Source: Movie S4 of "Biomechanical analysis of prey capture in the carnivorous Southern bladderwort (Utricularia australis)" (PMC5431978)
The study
The authors put single, empty suction traps (bladders) of the aquatic plant Utricularia australis, glued to a hollow needle, into small water-filled cuvettes with living planktonic crustaceans, Ceriodaphnia dubia, and film encounters between them at high speed.

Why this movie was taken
It is one of 14 recorded events (event 04), used to follow the animal and the moving parts of the trap together. Single panel, greyscale, transmitted-looking light through a stereo microscope, no stain or marker. The trap is seen from the side with its entrance facing left; the trapdoor, which carries trigger hairs on its outer side, can be seen through the translucent wall. The round dark object inside, near the upper entrance in the first frame, is an air bubble. Recorded at 10,000 frames per second (0.1 ms per frame; 279 frames, so about 28 ms if no frames were dropped), played at 10 frames per second. No clock or scale bar; the trap entrance is 0.51 mm high and the animal about 0.44 mm long.

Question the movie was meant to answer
How do the animal, the trapdoor, the trap body and its contents move during an encounter, and with what timing?

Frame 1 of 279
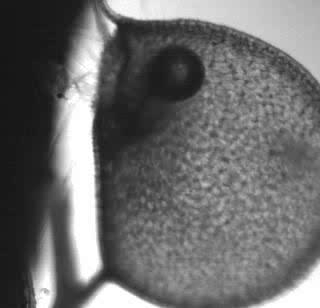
A Utricularia bladder is a suction trap with a thin, elastic wall, and it is closed by a flexible door resting on a thickened threshold. From other work, glands pump water out over many minutes, so the interior falls below ambient pressure and the side walls are drawn inward, storing elastic energy. Touching the trigger hairs disturbs the door, which buckles and swings inward. The walls then recoil and water rushes in, carrying prey, before the door recloses. The door's opening and closing take only milliseconds, hence 0.1 ms sampling. The experiment asks how door, wall, contents and animal move relative to one another, and whether a swimming crustacean could resist or escape the flow.

The trap now appears closed and ready. The entrance tissues and door form a continuous dark, oblique barrier behind the mouth, and the air bubble sits just inside, a useful tracer of internal movement. Fine branched processes and a small dark spot lie just outside the mouth; they are probably the Ceriodaphnia's antennae and eye, though trap appendages could contribute. Because the side walls bow toward and away from us, this view cannot confirm that they are drawn in, and one frame cannot show whether a hair has been touched.

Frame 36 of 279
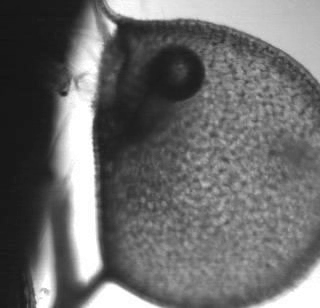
The Ceriodaphnia is edging slowly toward the mouth while the trap stays set. Over about 3.5 ms its dark eye spot advances only some 25–30 µm, under 10 mm/s. A fine, forked set of processes lies between the eye and the mouth, and its branches hold almost the same place while the eye closes on them. They could be second antennae, the animal's swimming limbs, held out against the water as the body moves up behind them; in cladocerans generally, strokes of these antennae drive the body forward. Bristles of the trap entrance would also stay still, so this interval alone does not settle whose they are.

The trap shows no response: the door's dark barrier, the wall outline and the bubble all hold their positions. Rapid inflow would be expected to displace the bubble, so there is no sign of suction, and the advance is best explained by the animal's own swimming. Contact with a trigger hair cannot be resolved here.

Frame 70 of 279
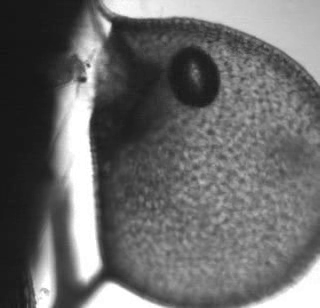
The trap has fired, in two steps: the door first buckles inward, waits, then swings open, all within about 1 ms. Soon after frame 36 the door's outer face begins to creep inward by some 10–20 µm, while the Ceriodaphnia speeds up to about 40–50 mm/s, roughly five times its earlier pace, probably by an antennal stroke. Between frames 60 and 63 the recess in front of the door deepens abruptly, the snap from an outward to an inward curve, and the bubble is nudged deeper. The door then holds for about 0.4 ms before the upper door swings wide between frames 67 and 70, leaving a funnel behind the mouth.

The bubble is driven farther in and squeezed into an oval, presumably by the moving door and the water it pushes, perhaps with the first inflow. The entrance tissues start to shift outward only as the door opens, while the lower trap barely moves, which fits release of elastic strain in the wall.

The animal's eye and appendages are at the mouth but still outside, so door buckling precedes capture. Its proximity makes an appendage touching a trigger hair the likely cause, though that contact is not resolved.

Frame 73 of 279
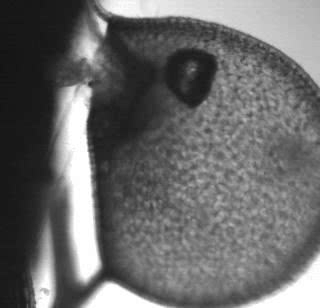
The Ceriodaphnia is now being drawn in: in 0.3 ms its eye moves from just outside the mouth to about level with the rim, far faster than in its earlier swimming and without a clear antennal stroke. The onset of suction explains this best. The entrance closes part of the gap itself, because its rim and door attachment keep moving outward while the rear and lower trap barely shift, consistent with continuing elastic recoil near the mouth.

The door stays folded inward as a funnel. It has moved outward slightly with the entrance rather than deeper into the lumen, so its main inward swing appears complete.

The bubble skews, develops a deep notch on the side away from the door, then becomes pear-shaped, all in successive frames. Changing pressure and flow have probably set its surface oscillating; a bubble this small can do so within a few tenths of a millisecond. It therefore signals abrupt internal forces, but cannot by itself give flow direction or speed.

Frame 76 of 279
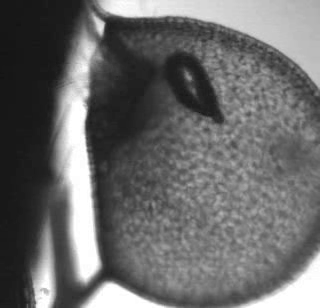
The trap swallows the Ceriodaphnia within about 0.3 ms. At the start its eye is level with the rim and the trunk trails outside. The eye then disappears into the entrance, the rear of the body follows as a blurred, striated patch, and now only faint streaks remain outside. The recess behind the rim darkens as the animal fills it, though its outline is lost against the door and entrance tissues. Moving most of a 0.44 mm body through in this time implies roughly 1 m/s or more, far beyond its earlier swimming, so suction must be carrying it; no escape stroke is visible.

The door stays folded inward, leaving the passage open, while the rim edges slightly farther outward, probably from continuing wall recoil.

The bubble sends out a narrow tail toward the lower rear, then becomes a slanted spindle. Inflow past the door is probably stretching it, although its own surface oscillation could contribute.

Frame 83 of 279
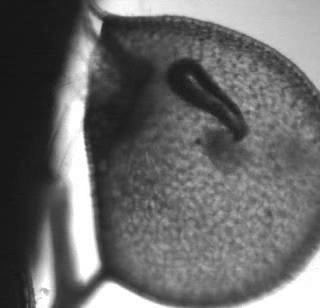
The Ceriodaphnia shoots out of the door funnel into the trap lumen and then starts to slow. Its body clears the door within about 0.3 ms, then advances less than half as fast per frame by the end. The water jet is probably spreading and weakening as it enters the wider lumen, with drag from slower water adding to the braking.

The animal also appears to rotate by roughly half a turn. A dark spot, probably its eye, leads at first, lies mid-body at frame 79, and trails from frame 81 on. No antennal stroke is visible, so shear in the jet is the likely cause.

The bubble stretches along the animal's path and hollows on the side facing it, then at frame 80 snaps back to a compact body in a single step, leaving a tiny satellite where its tail has pinched off. It then lengthens again and the satellite is lost from view, perhaps re-merged. This strengthens the case for stretching by inflow, with surface tension driving recoil.

The door remains folded inward, while the rim creeps outward only slightly, so most recoil visible from this side seems spent.

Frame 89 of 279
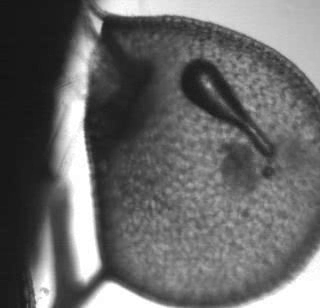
The Ceriodaphnia is now carried passively by water that keeps circulating inside the trap. It drifts deeper at a roughly even pace over 0.6 ms, at a few tenths of a metre per second at most, well below its entry speed. The dark spot, probably its eye, shifts from the trailing edge until it merges with the body outline, so the animal is still turning slowly, partly perhaps out of the plane of view. No antennal stroke is visible.

A small particle lower in the lumen moves steadily the opposite way, toward the entrance side. The incoming jet has probably set up a recirculating vortex, with return flow below the animal's path.

The bubble's leading tip keeps pace with or outruns the animal while its rounded rear lags, drawing it into a thin-necked teardrop. A satellite appears at the tip from frame 85 and stands clearly apart by frame 89, as expected when surface tension pinches off a stretched gas tail.

The door stays folded inward and the rim barely moves, so reclosure has not visibly begun.

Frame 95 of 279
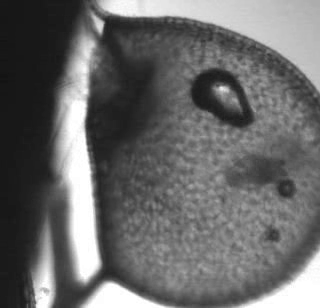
The Ceriodaphnia has slowed further and is now turning in the circulating water rather than travelling deeper. It advances only about a quarter of its body length in 0.6 ms, while its long axis swings from nearly upright to nearly level. No antennal stroke is visible.

The flow's tracers strengthen the vortex interpretation. The existing gas satellite first moves deeper, then curves down along the rear of the lumen and starts back toward the entrance, covering several times the animal's distance. The small particle continues entranceward, rising slightly. The animal turns in the same sense, so the vortex probably applies the torque.

The main bubble's neck pinches through between frames 90 and 91, releasing a second, larger satellite that also heads down the rear. The pointed tip then retracts into a knob and the bubble becomes compact, so surface tension now outweighs stretching, consistent with weakening shear around it.

The rim's outward creep has stopped, with at most a slight shift back. The door is still open, but its part nearest the hinge starts to swing back toward the mouth, about 2–2.5 ms after opening. In other work the door closes by its own elastic reset force once inflow can no longer hold it open (PMC4717191), so suction is probably fading.

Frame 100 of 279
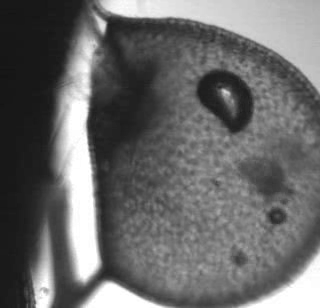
The water in the lumen is still turning as a vortex, and the Ceriodaphnia turns with it more than it travels. Over 0.5 ms the body's deeper end swings down until the long axis slopes toward the lower rear, while its centre moves on by less than a quarter of its length. No antennal stroke can be made out; small dark specks near the lower end could be appendages or debris.

The tracers outline more of the loop. The larger gas satellite descends behind the animal, the smaller one runs down and entranceward along the floor, and a faint particle on the animal's entrance side rises. Both satellites take slightly shorter steps by the end, so viscosity is probably already draining the circulation.

The main bubble's knob swings downward in the same sense. A notch deepens beside it by frame 98, then fills by frame 100 as surface tension rounds the bubble.

The upper entrance now draws back slightly, perhaps as elastic rebound after its outward overshoot. The door keeps swinging back relative to the rim: its band near the hinge has nearly regained its resting distance, while the part farther down still bulges into the lumen. Closing is therefore under way but far from complete.

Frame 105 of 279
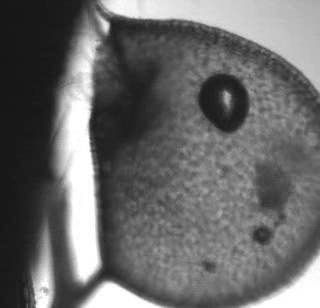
The captured Ceriodaphnia keeps turning in the trap's decaying vortex, now with little travel of its own. Over 0.5 ms its long axis swings from a slope to nearly upright as the lower end comes round toward the entrance, while the body sinks slightly. Because this is the same sense as the surrounding flow and no antennal stroke can be made out, passive rotation remains the best explanation. The specks beside its lower end keep station with the body, making appendages somewhat more likely than loose debris.

Both gas satellites continue down and entranceward, and the faint particle rises while drifting away from the entrance, tracing the return side of the loop. The smaller satellite's later steps are mostly shorter, consistent with viscous damping.

The main bubble loses its flattened flank and point and becomes egg-shaped, as surface tension overcomes the weakening shear.

The upper rim continues its slow retreat, supporting elastic rebound. Relative to the rim, the door near its hinge now holds close to its resting line, and the recess in front of it is shallower than when fully open. The middle and lower door still bulge inward, so the mouth has not sealed.

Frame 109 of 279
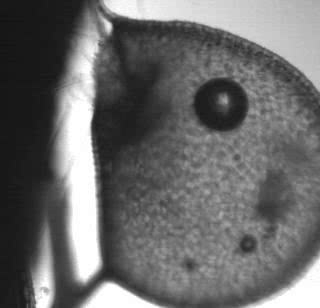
The circulation in the trap is still weakening, and the main bubble has now escaped its deforming effect. Over 0.4 ms it changes from egg-shaped to nearly spherical, reaching that form by frame 108. Surface tension therefore exceeds the remaining shear, although inertia could still carry the bubble past a sphere.

The Ceriodaphnia sinks steadily, at roughly 0.2 m/s, as its lower end swings a little farther toward the entrance. The specks beside that end move round with it, which again favours appendages, but no antennal stroke can be made out, so passive turning in the vortex still fits best.

Both gas satellites slow as they travel entranceward; the larger one's path flattens and the smaller one begins to rise slightly, rounding the floor of the loop. The rising particle moves deeper into the lumen and sharpens, so it is probably also moving through the focal plane, as expected in a three-dimensional vortex.

The upper rim retreats slightly further. The door goes on unfolding from the hinge downward: its upper-middle part has now swung back to about its resting distance from the rim, opening a pale notch behind it, while the lower part still bulges inward.

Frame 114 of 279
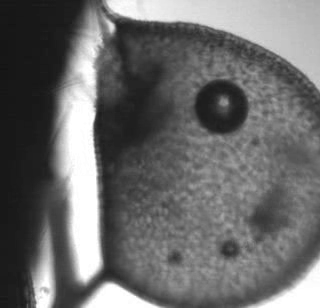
The trap's contents still turn as one slowing vortex, and the Ceriodaphnia is now being carried around its lower bend. Over 0.5 ms the body sinks and its long axis tilts again, the lower end swinging entranceward while the upper end trails and fades. The specks at that end travel with it, and without a discernible antennal stroke passive transport remains the better reading.

The larger gas satellite stops descending and runs almost level toward the entrance at a nearly steady pace. Farther round the loop, the smaller one keeps rising with slightly shorter steps, and the upper particle still moves up and deeper, so the circulation persists but decays gradually.

The main bubble swings slightly past a sphere: by frame 111 it is about 9% longer one way than the other, along a new axis, and by frame 114 it is nearly round again. Its shape oscillation is therefore small and fading. It shifts only slightly downward, roughly in step with the upper rim, which continues to draw back while the lower trap stays put. The door's upper half keeps its regained position relative to the rim, but its lower part is still folded inward about 5 ms after firing, so closing is incomplete.

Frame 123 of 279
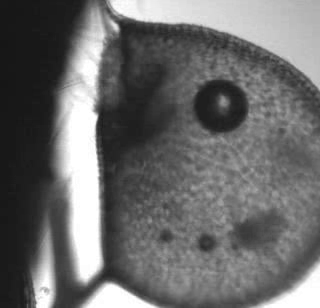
The door is completing its return from the hinge downward: by about frame 121 its middle part has also swung back, and only in the last frames does the lowest bulge begin to flatten, about 5.5–6 ms after firing. The mouth is probably close to sealing. The upper rim draws back further meanwhile, past its pre-firing position, as if it overshoots elastically.

The captured Ceriodaphnia is still carried around the lower bend of the vortex, which continues to slow. Over 0.9 ms it sinks by about a quarter of its length and moves entranceward by nearly as much, while its long axis swings from steep to a shallow slope. It moves much as the surrounding flow does and no antennal stroke can be made out, so passive transport still fits best. A dark speck stays beneath its leading end, again favouring an appendage over loose debris.

The larger gas satellite runs level at first, then begins to rise and falls to roughly half its earlier pace by the last frames, as expected where viscosity drains the flow and the path bends upward. The smaller one, farther round, now climbs more than it advances. The upper particle still drifts deeper, so the loop remains intact. The main bubble stays round and nearly stationary.

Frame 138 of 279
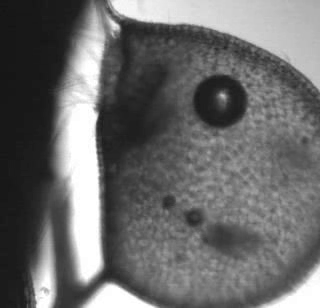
The trap door recloses. Between frames 122 and 130 its lower part flips from an inward to an outward curve, the recess in front of it shrinks to about its resting depth, and the door's dark line again stands nearly upright behind the rim, about 6 ms after opening. Closing thus takes several milliseconds against well under one for opening. In Utricularia vulgaris, closure was complete at 6.4 ms, with the walls still drawn in (PMC4717191). The free edge itself is hidden, so a watertight seal is inferred. The rim is at its farthest inward point and barely moves.

The vortex keeps slowing but remains a closed loop, and the captured Ceriodaphnia is rounding its lowest part. Over 1.5 ms the body travels about half its visible length entranceward, its sinking tapers off, and its long axis passes through level until the leading end is the higher one. The speck stays with that end, supporting an appendage; with no antennal stroke visible, passive turning still fits best.

The larger gas satellite now climbs steeply, and the smaller one rises almost straight up. The upper particle continues rearward and starts to descend, marking the loop's opposite side. The main bubble stays round but drifts slowly upward, by residual flow or, if the view is upright, buoyancy.

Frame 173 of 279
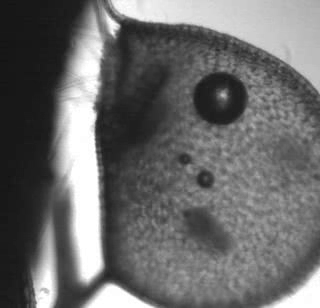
The trap's vortex is running down markedly while keeping its direction, as expected if viscosity dissipates the jet's momentum now that the door is closed and no inflow renews it. Over 3.5 ms both gas satellites rise and bend deeper into the lumen, but their later steps shrink to about a third of the first. The upper particle now descends along the rear, so the loop still turns as a whole.

The Ceriodaphnia slows with them. Its body creeps entranceward and begins to rise, and its long axis tips by about 30° from a shallow slope to a steep one. The speck keeps its place at the upper end, further favouring an attached appendage. With no antennal stroke visible, this braking looks like that of a passive body in weakening flow.

The main bubble stays round and rises only slightly, mostly early, so residual flow is likelier than steady buoyancy. The door's line holds nearly upright close behind the rim, slightly nearer the mouth than before firing, with no sign of reopening. The upper rim eases outward a little from its inward extreme, roughly 10 ms after firing.

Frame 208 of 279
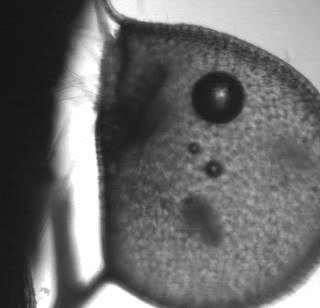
The vortex inside the trap is spinning down smoothly, and its contents now only creep along their old paths. Both gas satellites keep rising and moving deeper, nearly in parallel, but over 3.5 ms their steps shrink to less than half, while a small particle still descends along the rear. The loop therefore keeps its direction as viscosity drains its momentum. Steady buoyant rise would not slow the satellites this way.

The Ceriodaphnia rises slowly as its lower end swings entranceward, steepening its long axis in the same sense as the loop. Its turning slows too, and the speck stays at its upper end. No antennal stroke is visible, so it still behaves as a passive body.

The main bubble stays round and creeps slightly upward and toward the entrance, unlike the satellites, so weak local flow near the upper wall may be moving it. The rim holds still and the door stays in its closed posture about 14 ms after firing, so nothing suggests renewed inflow.

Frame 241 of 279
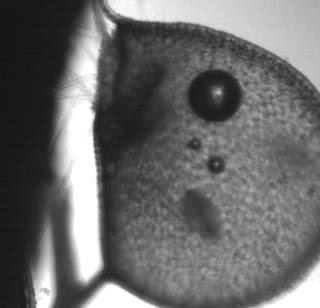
The trap's flow is nearly spent, but the vortex keeps its direction. Over 3.3 ms both gas satellites rise only slightly while edging deeper, with smaller steps toward the end, and a particle at the rear sinks a little and begins to drift toward the entrance. Viscosity is probably removing the last of the jet's momentum.

The Ceriodaphnia also rises a little but now barely turns in view. Its outline looks slightly broader, perhaps from slow roll out of the plane. It shows no antennal stroke, so this window gives no sign of active escape; it cannot tell us whether the animal is stunned or simply has not yet responded.

The upper entrance creeps gradually outward while the lower trap moves less, suggesting late elastic or viscoelastic relaxation, or slight rocking on the mount. The main bubble shifts by a similar amount, so shared movement with the upper trap may explain its entranceward drift better than the local flow suggested earlier. The closed door travels with the rim about 17 ms after firing.

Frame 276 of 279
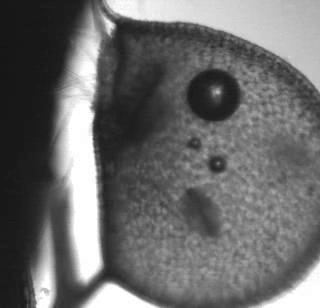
The trap has almost come to rest, with the Ceriodaphnia inside and the vortex close to exhausted about 21 ms after firing. Over 3.5 ms the larger gas satellite edges only slightly deeper and upward, while the smaller one hardly moves. The rear particle no longer clearly sinks. Viscosity has probably removed nearly all of the jet's momentum.

The animal shifts by a tiny fraction of its length, without clear turning or an antennal stroke. Passive suspension fits, but the window is too short to judge whether it is injured.

The main bubble creeps a little farther toward the entrance, mostly in the first half of the interval, while the upper rim eases outward by a smaller amount and then stops close to its pre-firing position. Both fit a last slow relaxation of the upper trap, though weak local flow could add to the bubble's drift.

The door's line is unchanged and still upright close behind the rim, its closed posture. In other work the trap of Utricularia vulgaris is reset by water pumping over about 15–30 minutes (PMC4717191), far beyond this recording.

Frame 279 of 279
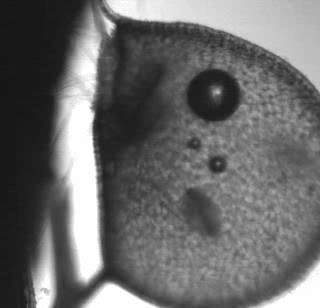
The trap, its water and the captured Ceriodaphnia show no movement distinguishable from frame-to-frame flicker over this last 0.3 ms. The animal keeps its tilt and shows no antennal stroke, the gas satellites and main bubble hold their places, and the rim and closed door are unchanged. This agrees with a nearly exhausted vortex, but the interval is too short to rule out slow drift or to reveal whether the animal is stunned, injured or about to swim.

Across the movie, the trap's timing outpaces its prey: the door buckled and opened within about 1 ms, the animal was inside the lumen roughly 1 ms later, the door swung shut about 6 ms after opening, and the remaining 15 ms or so went mainly to viscous spin-down. No escape stroke was visible once suction began. The watertight seal itself is inferred, because overlapping entrance tissue hides the free edge of the door.

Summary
The Utricularia trap holds its interior below ambient pressure behind a flexible door (known from other work), and captures prey by releasing that load. Here the trap stayed set for about 6 ms while the Ceriodaphnia swam to the mouth, slowly at first, then at about 40–50 mm/s. The door crept slightly inward, snapped to an inward curve at about 6.0–6.2 ms, paused, and swung open by 6.9 ms with the animal still outside. Suction drew its eye to the rim by 7.2 ms and carried most of its body inside by 7.5 ms, at roughly 1 m/s or more. By 8.2 ms the animal was in the lumen, braking and turning. The jet stretched the gas bubble, which shed two lasting satellites, and set up a vortex that carried the animal round passively. The door began to swing back about 2 ms after opening and was closed by about 13 ms. The vortex decayed over about 20 ms and was almost still at the end. The upper entrance swung outward until about 8 ms, passed its starting position near 11 ms, reached its inward extreme near 13 ms, and ended near where it began. No escape stroke was visible.

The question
Largely answered. The order and timing are clear: approach (frames 1–60), door buckling (60–63), opening (67–70), entry (70–76), lumen transit (76–83), door return from the hinge downward (about 90–130) and spin-down (83–279). The last step of closing, when the lower door regains its outward curve, falls at frames 122–130, about 6 ms after opening. The free edge stays hidden, so the seal is inferred. Trigger-hair contact is not resolved, and the side walls' main recoil lies along the line of sight. Speeds are approximate, scaled from the 0.51 mm entrance.

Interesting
First, the entrance overshoots inward before returning, and its extreme coincides with door closure. This could be elastic wall recoil, or a damped swing of the whole trap reacting to the jet or to the stopping of inflow. I am confident of the motion but not the cause. Filming from two sides with different mounts, while tracking wall and needle, would separate them.

Second, the door moves in two steps when it opens: it creeps and buckles, then waits about 0.4 ms before swinging wide. The pause is clear; the slow creep beforehand is only a few tens of micrometres at most and may mark the first touch of a trigger hair. Frontal high-magnification filming of the hairs would test that. The bubble might seem a pressure gauge, but its gas volume before and after firing cannot be told apart here, because the door blurs its first outline.

Third, the Ceriodaphnia shows no discernible stroke for about 20 ms inside. Its reaction time may simply be longer, or it may be stunned. I am fairly sure it was passive, but not why. Longer recordings, and freshly killed animals as controls, would distinguish these.

